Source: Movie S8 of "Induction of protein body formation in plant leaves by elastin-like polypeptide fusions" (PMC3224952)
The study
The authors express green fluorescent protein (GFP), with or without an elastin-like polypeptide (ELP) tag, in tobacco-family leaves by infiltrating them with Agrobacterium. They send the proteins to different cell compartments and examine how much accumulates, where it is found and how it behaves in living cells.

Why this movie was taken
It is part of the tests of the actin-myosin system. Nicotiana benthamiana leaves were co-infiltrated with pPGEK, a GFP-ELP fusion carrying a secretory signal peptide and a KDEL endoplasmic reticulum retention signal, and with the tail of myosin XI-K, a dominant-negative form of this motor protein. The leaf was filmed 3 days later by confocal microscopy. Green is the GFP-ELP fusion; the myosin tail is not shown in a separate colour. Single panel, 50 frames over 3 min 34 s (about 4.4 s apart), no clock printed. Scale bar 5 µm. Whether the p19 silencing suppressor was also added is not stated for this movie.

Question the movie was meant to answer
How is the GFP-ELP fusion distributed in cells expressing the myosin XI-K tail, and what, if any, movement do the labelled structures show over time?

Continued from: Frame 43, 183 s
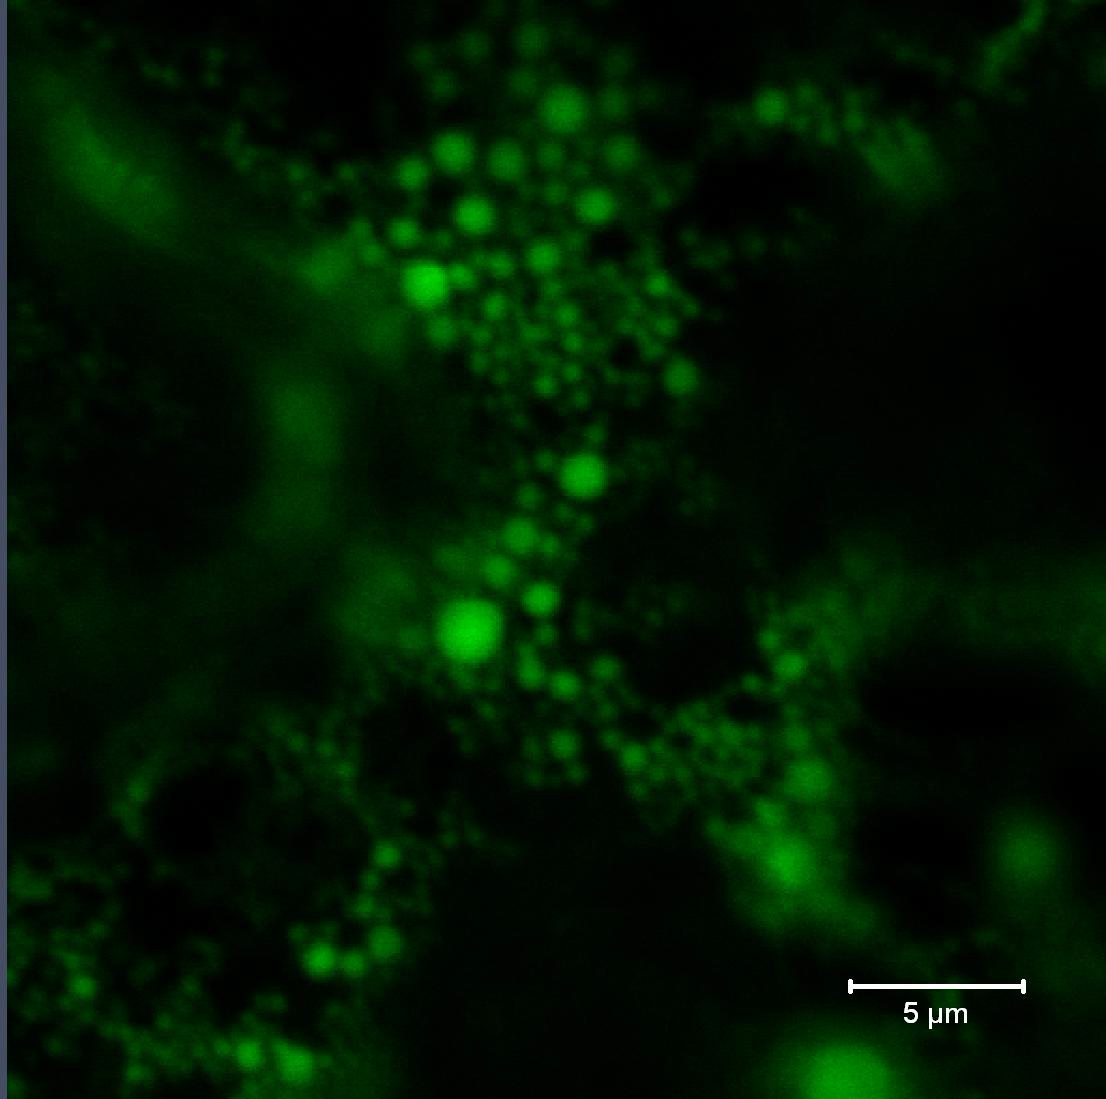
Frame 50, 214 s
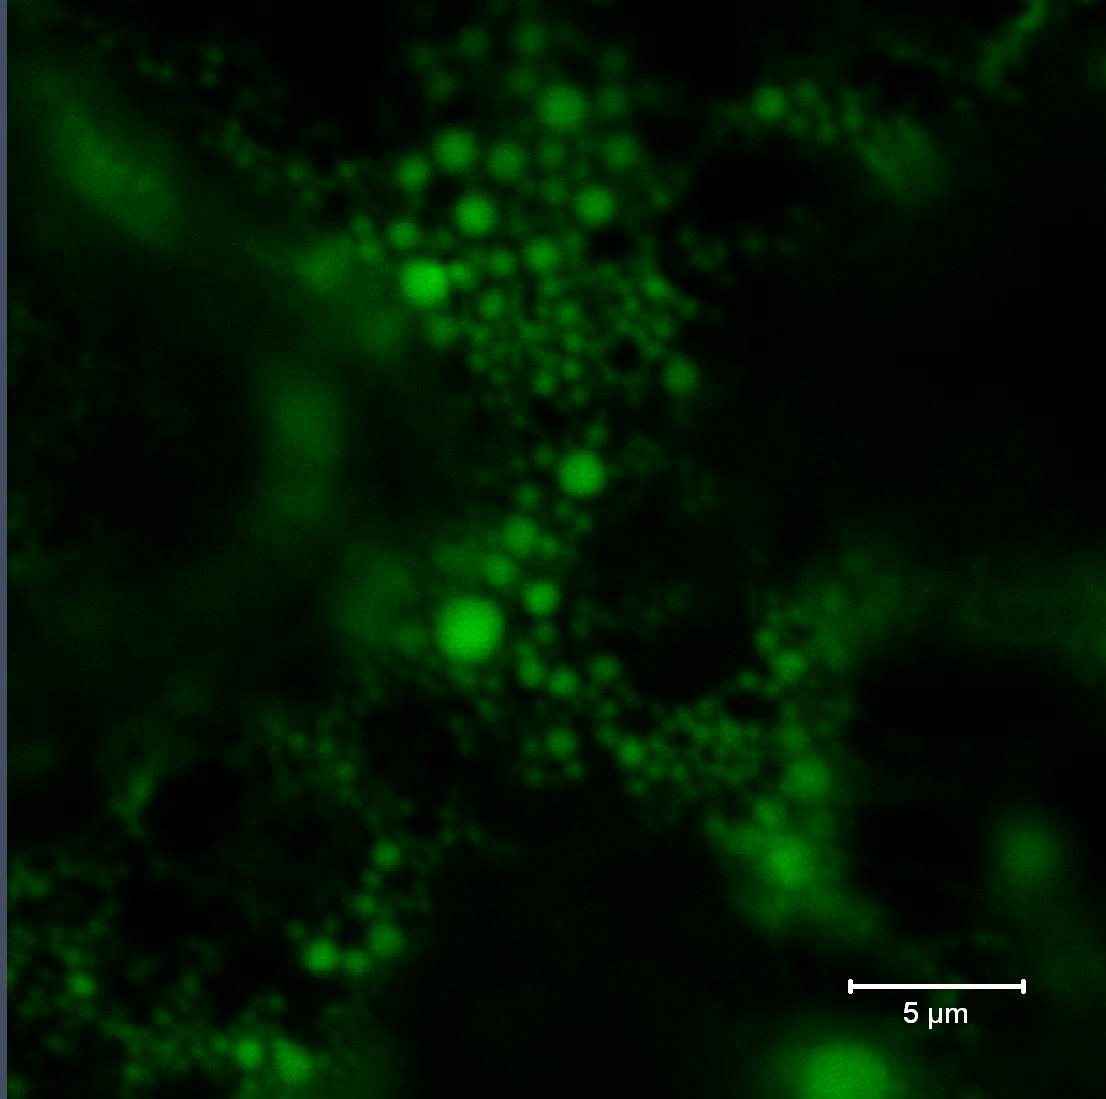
The protein bodies are still parked when the movie ends at three and a half minutes, and none that can be followed has made a run. Over this interval the larger bodies shift by only about 0.1 µm or less, mostly in the same direction, so slight tissue or stage movement is still the likely cause. The fine grains in the dense patch jostle around a small unlabelled gap, a bit under 1 µm across, that keeps its place. It may be an unlabelled organelle such as a mitochondrion, in which case the arrest extends to neighbours without GFP-ELP, but it could also be just a space between grains.

The ER-targeted fusion therefore sits mostly in stable, separate bodies that jiggle but do not travel. In the study's films without the tail, whole clusters of such bodies shear apart and rejoin and single bodies travel several micrometres, although some patches rest. Where latrunculin has broken down actin, the bodies stay nearly as still as here. The comparison supports myosin XI dependence, probably through loss of pulling, streaming or both. It rests on few fields without a marker for the tail, so a naturally quiet cell is unlikely but not excluded, and it cannot show whether XI-K alone is responsible, because its tail may also interfere with related myosins.

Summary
The leaf cells direct GFP-ELP into the ER with a signal peptide, and KDEL receptors return escaped protein from the Golgi. ELP self-association probably helps condense the fusion into protein bodies, which active actin-myosin transport would normally move. At 0 s the cytoplasm already holds round bodies, from fine grains up to one roughly 1.5-2 µm across, and a much dimmer fine mesh lies away from them. By 31 s the field has stretched slightly, by nearly 0.2 µm from top to bottom, and the mesh has changed its fine branches in place. By 61 s no body that can be followed has made a run, and the finest grains only jostle locally. At 92 s a few neighbours shift differently by about 0.1 µm, so the cytoplasm or ER around them gives slightly. From 122 to 214 s the bodies and the patches holding them keep their layout, while one smooth strand at the edge of the field slowly slims, perhaps partly through a change of focus. Over the whole movie the larger bodies shift by about 0.2-0.35 µm, mostly together, so slight tissue or stage movement explains most of it. No growth or fusion is clear among the larger bodies, and the steady fading is probably mostly bleaching. The XI-K tail probably removes the pulling force, the streaming, or both.

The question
GFP-ELP sits mostly in separate round bodies of many sizes, crowded into cytoplasmic patches and strands; no ER network stands out between them, but a dim mesh elsewhere may be ER or unresolved grains. The larger bodies hold their places and the fine grains jiggle without travelling; only the dim mesh and one strand visibly reshape. The frames at 0, 61, 122, 153 and 214 s show this by the unchanged arrangement around the largest body and in the patch above it. The movie clearly answers what the distribution and movement are in this field. It only partly answers why. The study's tail-free films show bodies travelling several micrometres and clusters rearranging, and its latrunculin film shows bodies nearly as still as here, so dependence on actin and myosin is well supported. But this movie shows neither tail expression nor cell health, some tail-free patches also rest, and very brief back-and-forth movements between frames could be missed.

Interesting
1. The bodies seem partly sorted by size: larger ones gather above and to one side of the dense patch of fine grains. The ER may make them under different local conditions, or they may be stages of growth. I am fairly sure of the pattern, less of its meaning. Time-lapse over days and three-dimensional imaging would test it.

2. Crowded bodies stay separate. Enclosing ER membrane is the likelier reason, because in other work an ER membrane marker outlines each ELP body and the protein inside is highly mobile (PMC4876836), which argues against a stiff core; the movie may also be too short. I am confident that no fusion is clear among the larger ones. An ER-membrane marker filmed together with the fusion over hours, with and without the tail, would show whether bodies ever merge.

3. The dim mesh reshapes within seconds while the bodies stand still. It may be ER tubules that still flex, or unresolved grains jostling. I am confident that it changes and unsure what it is. A brighter ER marker and faster imaging, with and without ATP depletion, would identify it and show whether the movement is purely thermal.

